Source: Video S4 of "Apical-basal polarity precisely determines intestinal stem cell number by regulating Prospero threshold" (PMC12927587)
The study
The authors use lineage tracing and ex vivo live imaging of Drosophila pupal midguts to ask how cell polarity and the fate determinant Prospero (Pros) control the number of intestinal stem cells.

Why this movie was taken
Miranda (Mira) is an adaptor protein that binds Pros. In this movie, if identified correctly, mira is knocked down by RNAi (esg-Gal4 with tub-Gal80ts, from late third larval instar at 30°C), and a pupal intestinal stem cell (pISC) is filmed at about 43 h after pupal formation. Red is membrane-targeted tdTomato in esg-expressing cells; green is Pros:GFP, a knock-in tag on Pros. Left panel: both channels; right panel: green alone. Confocal imaging of a dissected midgut in gelatin gel at 25°C, z-stacks of 8–12 µm, one every 60 s. The clock runs from 0 to about 1 h. Scale bar 10 µm.

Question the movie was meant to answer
In a pISC with mira knocked down, where is Pros:GFP and how does its intensity change before, during and after division?

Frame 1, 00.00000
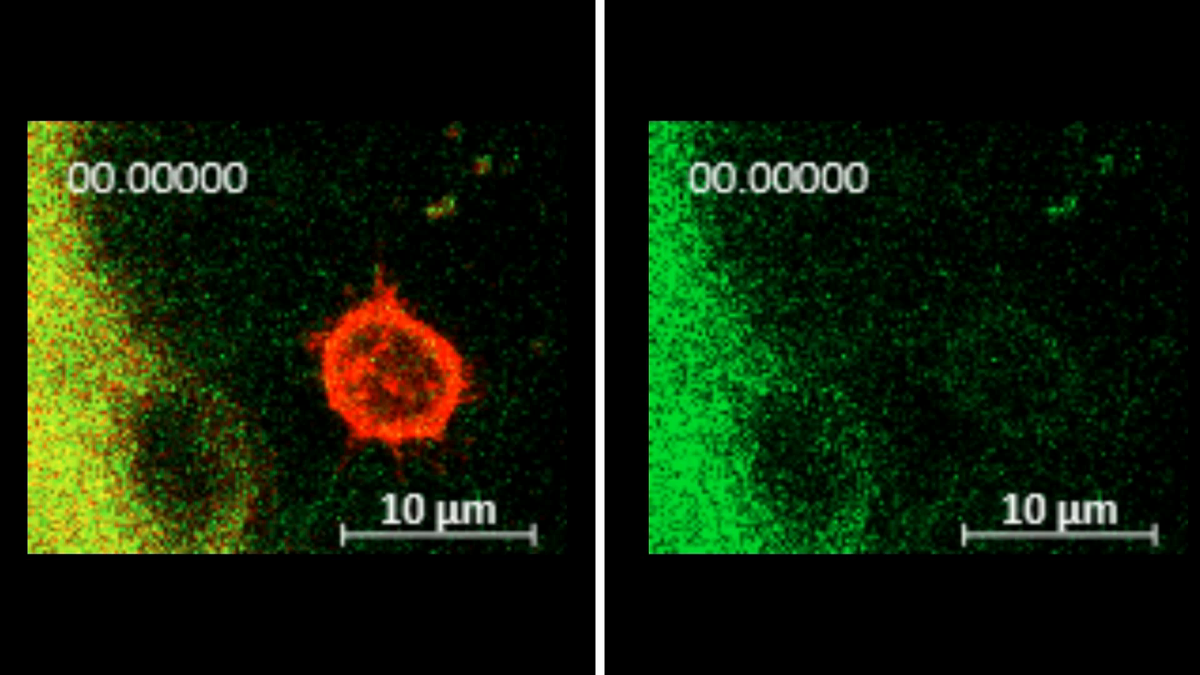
The pupal intestinal stem cell (pISC) is a progenitor that helps build the adult midgut, both by enlarging the stem cell pool and by founding enteroendocrine lineages. Prospero (Pros), a homeodomain transcription factor, promotes enteroendocrine fate, so its partition at division can decide which daughter remains a stem cell. In neuroblasts, Miranda tethers Pros to the basal cortex during mitosis, and one daughter inherits it and takes it into the nucleus. Here mira is knocked down, probing whether Pros still reaches the cortex, whether the daughters receive equal amounts, and how its level changes around division.

At the start, the single esg-positive cell is compact and roughly round, about 7 µm across. Membrane tdTomato outlines its cortex, fine spikes that are probably filopodia or retraction fibres, and internal membranes. Pros:GFP is scarcely above background within it, with at most a faint haze and no clear nuclear pool or cortical crescent. The cell therefore holds little Pros, or Pros too dispersed to detect. Its rounded shape could fit approaching mitosis, but no furrow is visible and this frame cannot fix the stage. The broad neighbouring glow appears in both channels, so it is probably autofluorescent gut material rather than Pros.

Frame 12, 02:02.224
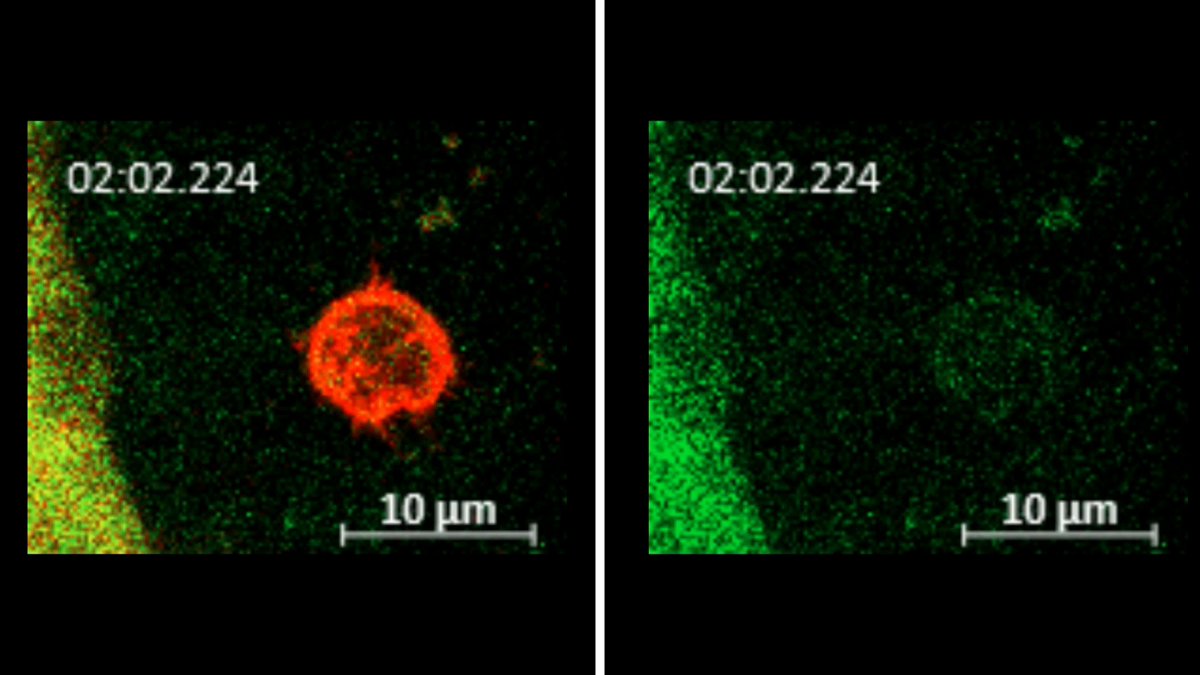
The pISC becomes rounder and smoother within about two minutes. The membrane marker shows a more circular cortex, with several spikes shortened or lost and one prominent protrusion remaining. This would suit a cell stiffening its actomyosin cortex and releasing its attachments as it enters mitosis, but that is a guess: no chromosomes or spindle are labelled. The single small indentation in the cortex is one-sided and is not evidence of a cleavage furrow.

Pros:GFP is now just distinguishable as a weak, grainy haze across the cell, perhaps slightly stronger toward the rim, with no crescent and no compact nuclear pool. If this signal is Pros, it is dispersed, as expected if Pros is not anchored to one side of the cortex. The gain is too small to call a rise in Pros, because the neighbouring tissue also changed, indicating a shift in tissue or focal plane that could expose the cell differently.

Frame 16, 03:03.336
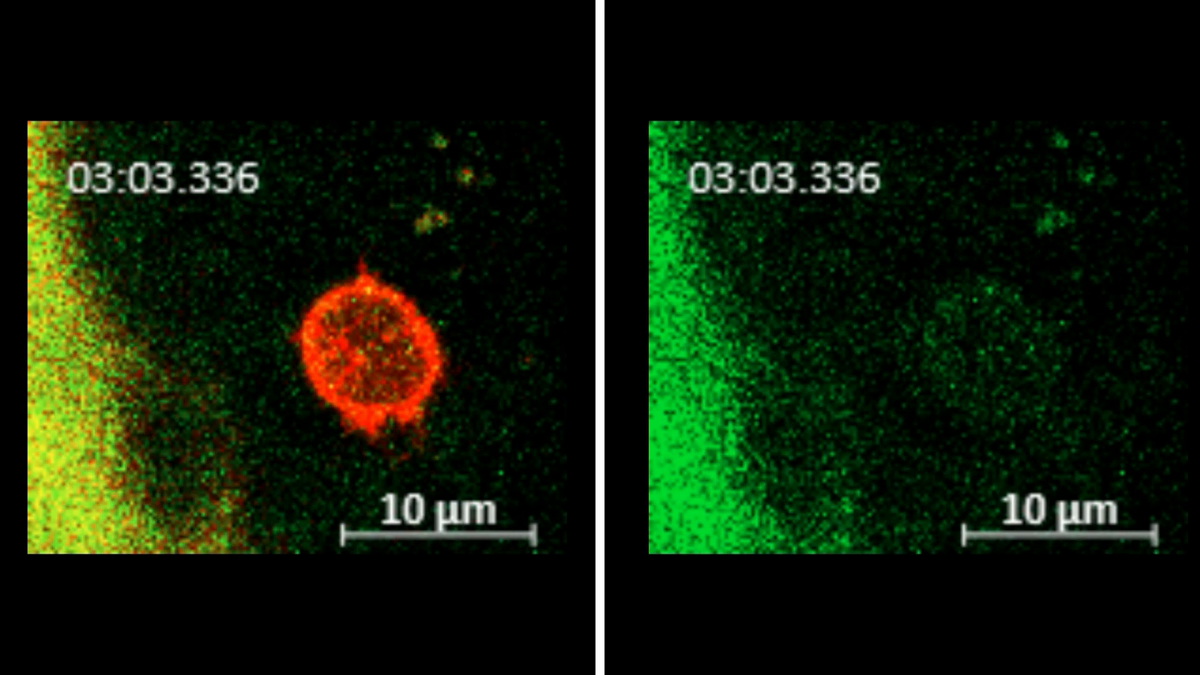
The pISC stays rounded and undivided, and its cortex is now a smoother, more continuous ring. The one-sided indentation is gone, which confirms that it was not an early furrow. Short membrane tufts persist at opposite sides of the cell, so it still keeps some protrusions or attachments, or their retraction remnants. The internal tdTomato-labelled membranes look sparser, leaving a clearer, speckled interior. This could be endomembrane reorganisation as the cell prepares to divide, but the neighbouring tissue has shifted again, so a different optical section through the cell could explain it equally well.

Pros:GFP remains a faint, grainy haze with no crescent and no nuclear concentration. The slight rim bias seen a minute ago is still there, with similar signal on the two sides of the cell. Membrane signal leaking into this channel could produce such an even rim, so it is not yet evidence of cortical Pros. The haze in the middle of the cell is less open to that objection and would fit Pros loose in the cytoplasm after loss of its Mira tether, although a signal this weak could equally mean that the cell contains little Pros.

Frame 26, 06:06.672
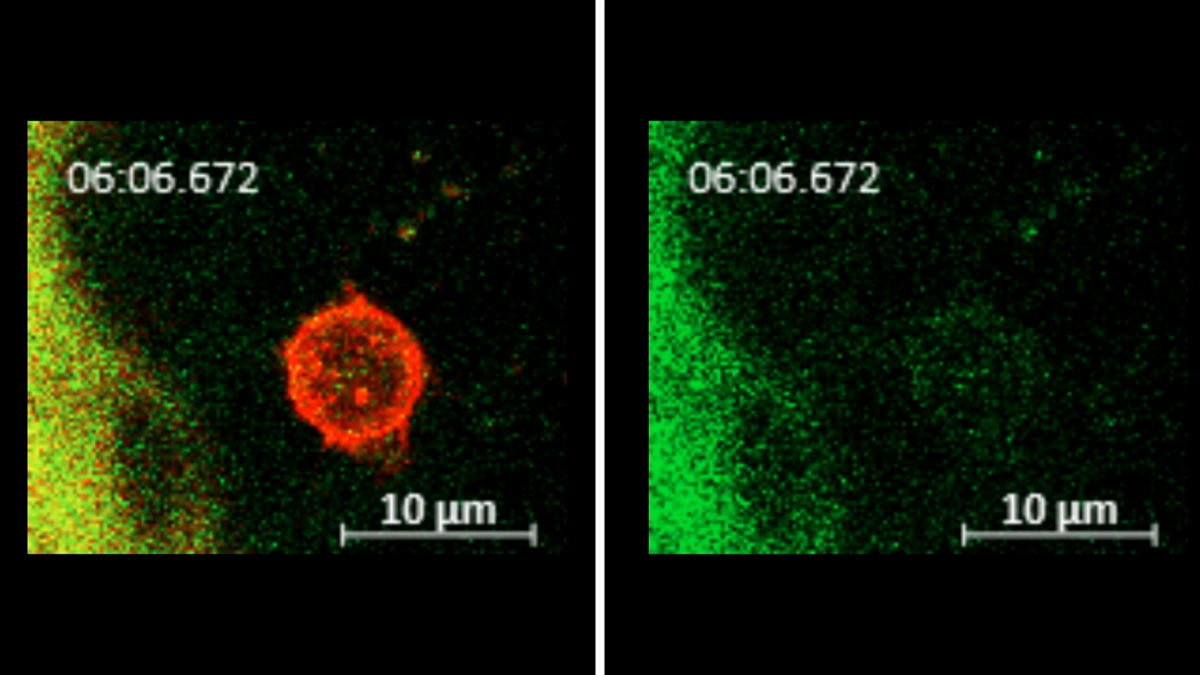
The pISC holds its rounded, undivided form for three more minutes, about 7 µm across, with no elongation or furrow. A sustained round shape would suit a cell between mitotic entry and anaphase, when tension in the cortex keeps it spherical while the spindle assembles, but a rounded interphase cell is not excluded. Membrane tufts stay at roughly the same places on opposite sides, so they are more likely lasting attachments or retraction fibres than actively probing filopodia. The internal tdTomato puncta keep changing number and position without a trend, which weakens the earlier idea of a progressive endomembrane reorganisation; moving vesicles or shifts in focus would suffice.

The faint Pros:GFP haze stays with the cell as it drifts, so it probably belongs to the cell, although weak autofluorescence could contribute. It spreads through the interior without a crescent or nuclear focus and does not clearly rise. If the cell is in mitosis, this fits untethered Pros, but the low signal keeps that provisional.

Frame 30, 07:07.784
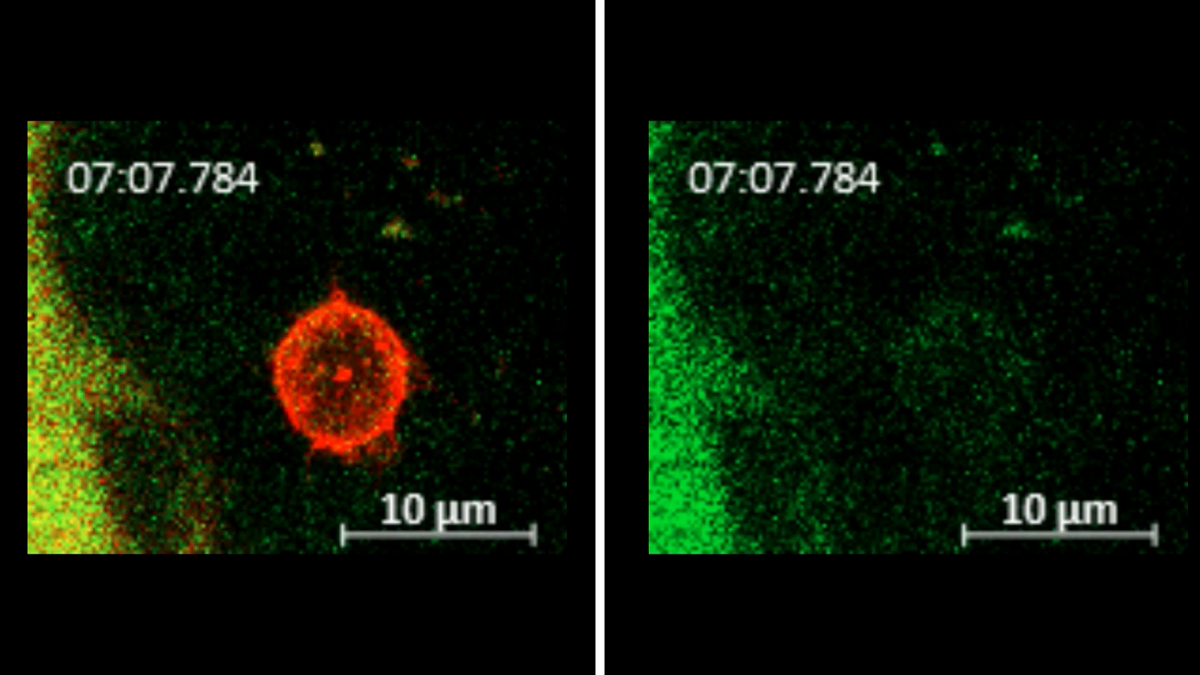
The pISC remains a single cell, but it now looks slightly oval, about 7 by 8 µm, with its longer axis running between the spike and the tufts on the opposite side. This could be the earliest stretching of anaphase. However, the change from the previous minute is small enough to come from a slight tilt or focus shift, and the cortex has no paired indentation, so division cannot be called yet. The protrusions persist at both ends, supporting stable attachments or retraction fibres.

The tdTomato-labelled internal membranes lie more toward the cortex, leaving a darker central zone around one bright punctum, probably a vesicle or endosome. Mitotic cells often exclude membranes from the spindle region, but an interphase nucleus would also leave such a gap.

Pros:GFP remains a faint haze with no crescent or nuclear focus. Pros shows no detectable enrichment toward either end of the long axis, consistent with a missing Mira tether but also with very low Pros.

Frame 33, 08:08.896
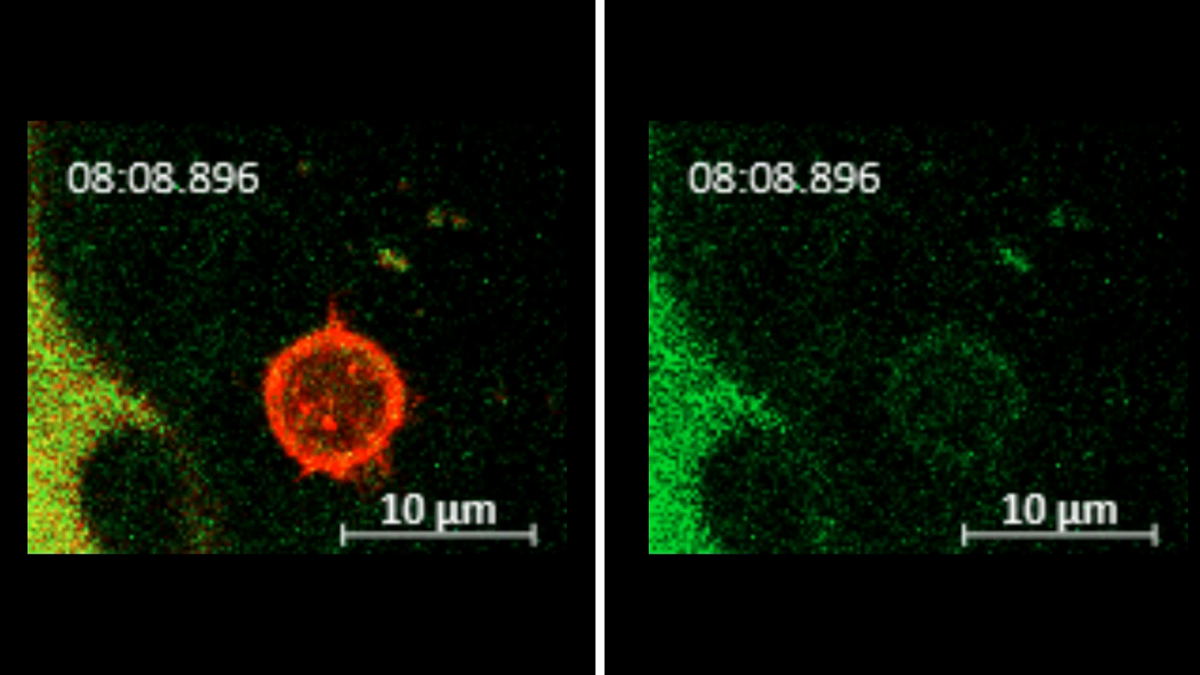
The pISC is nearly circular again, about 7 µm across, so the slight oval of the previous minute was not the start of anaphase elongation but probably a tilt or focus change. It remains a single cell with no furrow. The cortex forms an even, continuous ring, and the spike and opposite tufts stay in place, which fits a tensed, rounded cell still held by a few attachments. The central tdTomato punctum is no longer there, and several puncta now lie off-centre, as mobile vesicles or a different focal plane would produce.

Pros:GFP now traces the cell a little more clearly, as a weak haze with a faint rim around most of the circumference. The rim is somewhat stronger on the side facing away from the neighbouring tissue, roughly one and a half times the side facing it, but it is not gathered into a sharp crescent, and no nuclear focus appears. Part of the rim could be membrane signal leaking into this channel; the lopsidedness is harder to explain that way, because tdTomato is not brighter on that side. One minute is too little to call it polarity, and the overall signal has not clearly risen.

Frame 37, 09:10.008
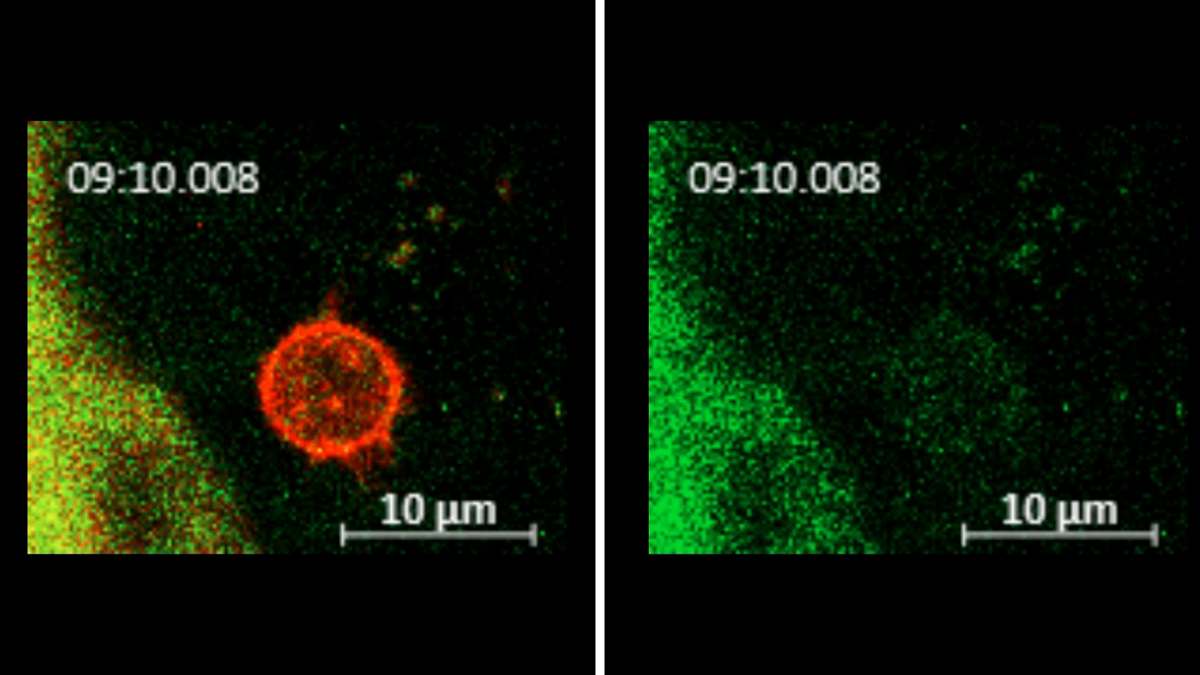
The pISC stays round and undivided, about 7 µm across, with no furrow or sustained elongation, so the system has not visibly advanced in this minute. The spike and the opposite tufts remain in place, again fitting a cell under even cortical tension that keeps a few lasting attachments or retraction fibres. The tdTomato-labelled internal membranes are rearranged once more, with puncta and a short curved strand just beneath the cortex. That strand could be endomembrane displaced toward the periphery, as around a spindle or nucleus, but the neighbouring tissue also looks quite different, so a new focal level is just as likely.

Pros:GFP is again mainly a dim haze filling the cell, and the rim stands out less than a minute ago. What rim there is stays weaker on the side facing the tissue. With no sharp crescent or nuclear focus, most Pros appears dispersed, as expected without its Mira tether; any bias toward the far side is shallow and could still be a tilt of the cell.

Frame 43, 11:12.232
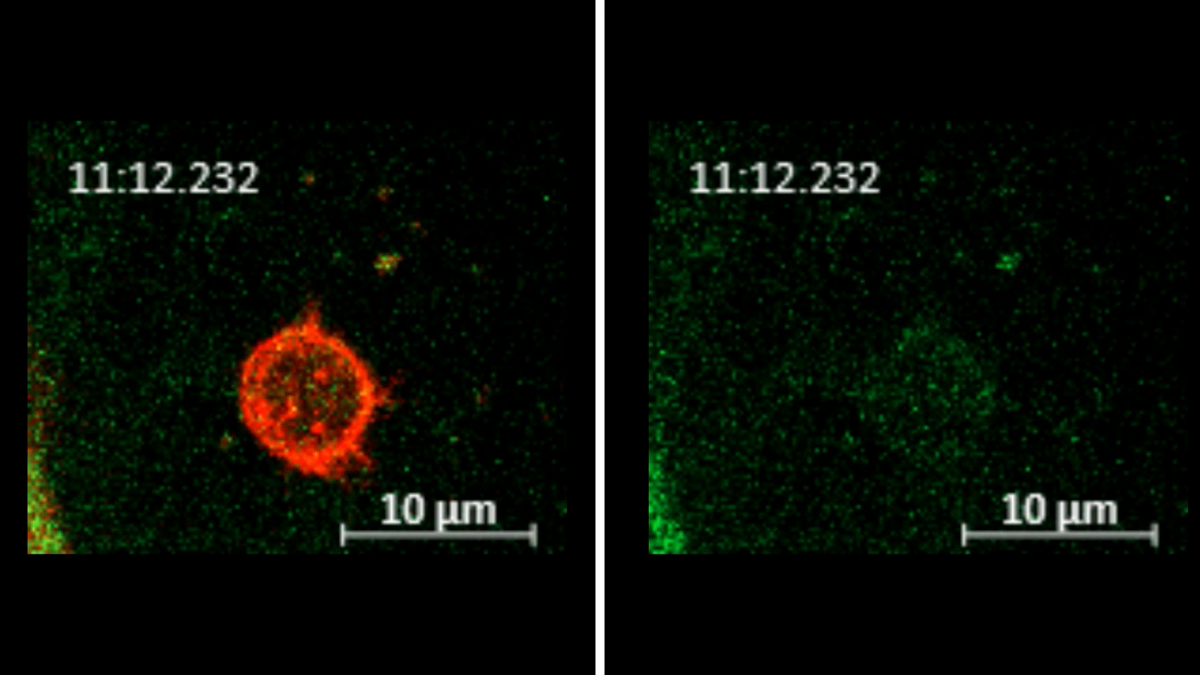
The pISC is still one rounded cell about 7 µm across, with no furrow or sustained elongation, so division has not visibly begun. Its earlier spike and the opposite tufts persist, while a small side tuft becomes clearer and the membrane looks thicker near the opposite tufts. These could be a new protrusion and local membrane folding, but a slightly different optical section would show the same. The tdTomato-labelled puncta remain scattered around a somewhat darker interior, which could be either a nucleus or a spindle region.

The neighbouring tissue has almost left the view, yet the Pros:GFP haze remains over the cell. This strengthens the view that the haze comes from the cell rather than from stray light from that tissue, though cellular autofluorescence is still possible. It has not brightened, and it forms no sharp crescent or nuclear focus, so most Pros is dispersed, compatible with loss of its Mira tether. The weak excess on the side away from the tissue is present again, now that stray light is least, which makes a real, shallow bias in Pros more likely.

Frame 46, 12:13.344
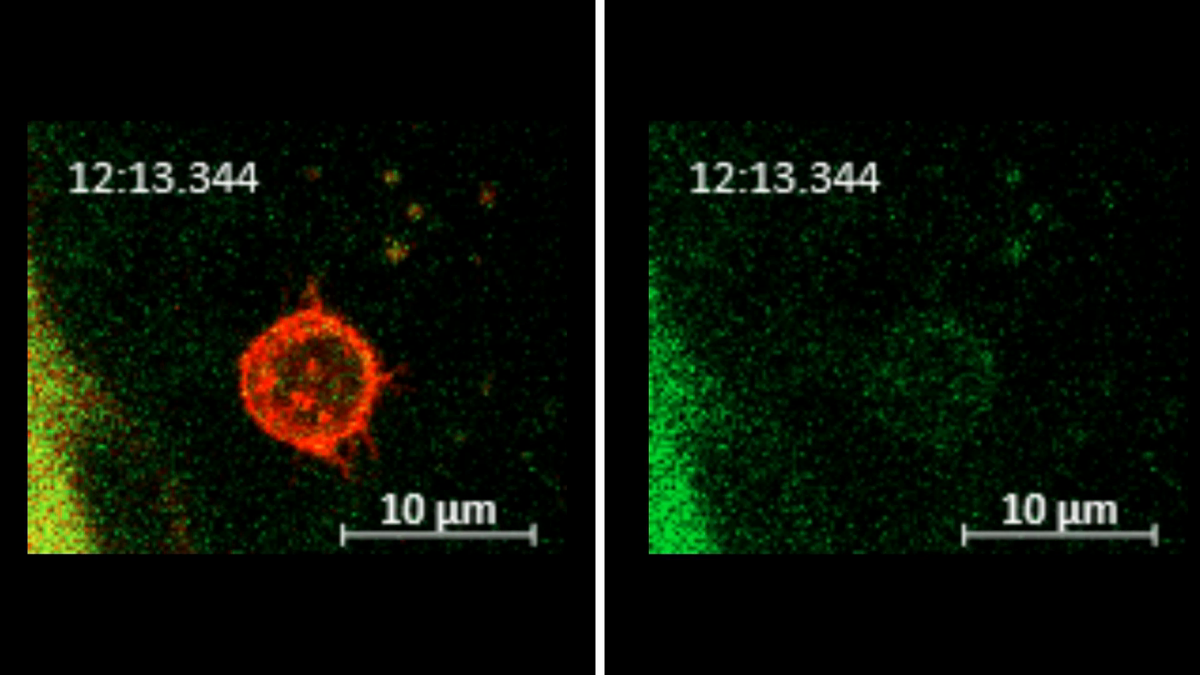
The pISC is still a single rounded cell about 7 µm across with no elongation or furrow, so it has not visibly moved toward division. The membrane that looked thickened near the opposite tufts is now a thinner cortex bearing separate fine spikes, so it was probably protrusions blurred together or cut obliquely rather than a lasting membrane fold. The side tuft persists, which makes it a real protrusion, and the cell therefore stays rounded while keeping several thin extensions or retraction fibres. The tdTomato-labelled puncta have rearranged around a somewhat off-centre clearer zone, which could still be either a nucleus or a spindle region.

The Pros:GFP haze stays about as weak as before even though the bright neighbouring tissue has returned, further evidence that it is not stray light from that tissue. It shows no sharp crescent or nuclear focus and no sign of a rise, so most Pros remains dispersed, with the same slight excess toward the side away from the tissue.

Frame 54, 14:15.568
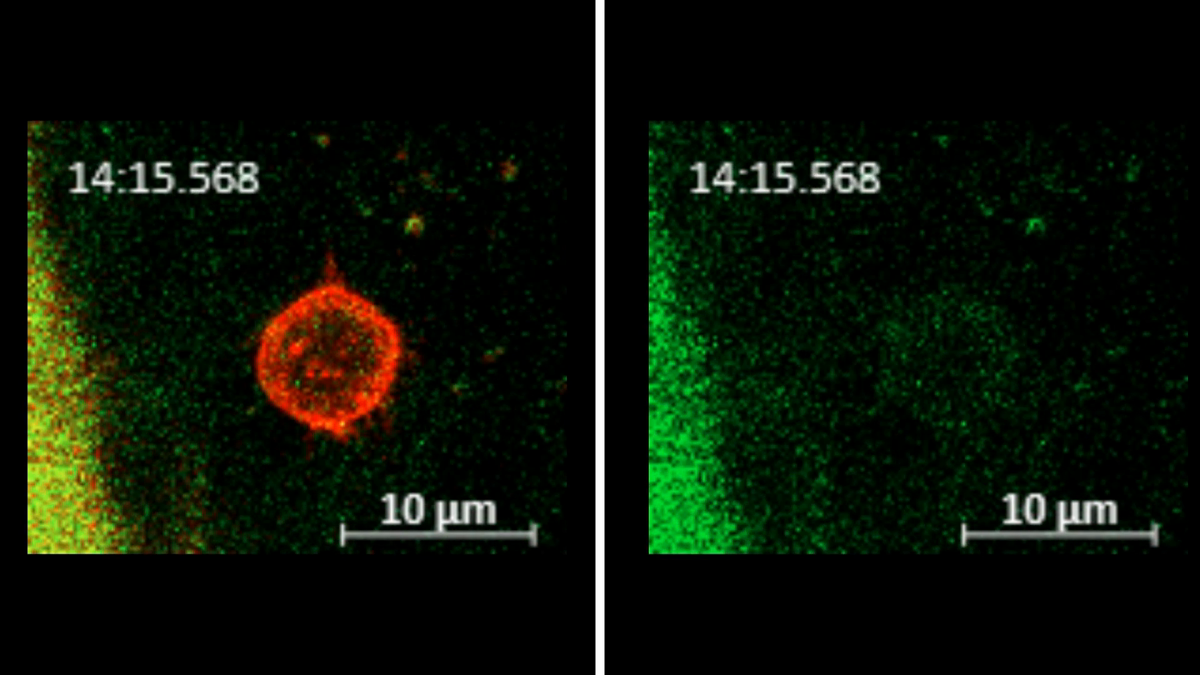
The pISC remains a single rounded cell about 7 µm across, with no furrow or sustained elongation. Fourteen minutes of rounding does not argue against mitosis, since in adult fly midguts stem cells took 30–60 min from metaphase to cytokinesis (PMC6277200), but it does not prove mitosis either. The side tuft has faded and the spikes at the lower pole are shorter and fainter, while the single opposite spike persists. The cell may be withdrawing some extensions, or they may have left the optical section.

The tdTomato-labelled puncta have kept mostly to the side facing the neighbouring tissue for about two minutes, leaving a clearer zone beside them. This makes a real vesicle-excluding structure more likely than random vesicle movement, though it could still be a nucleus or a spindle.

Pros:GFP remains a faint haze that fluctuates slightly without a lasting rise. There is no sharp crescent or nuclear focus, so most Pros is dispersed, but its cortical signal has been roughly one and a half to two times stronger away from the tissue than toward it in most minutes since about 8 min. That persistence hints at weak polarity.

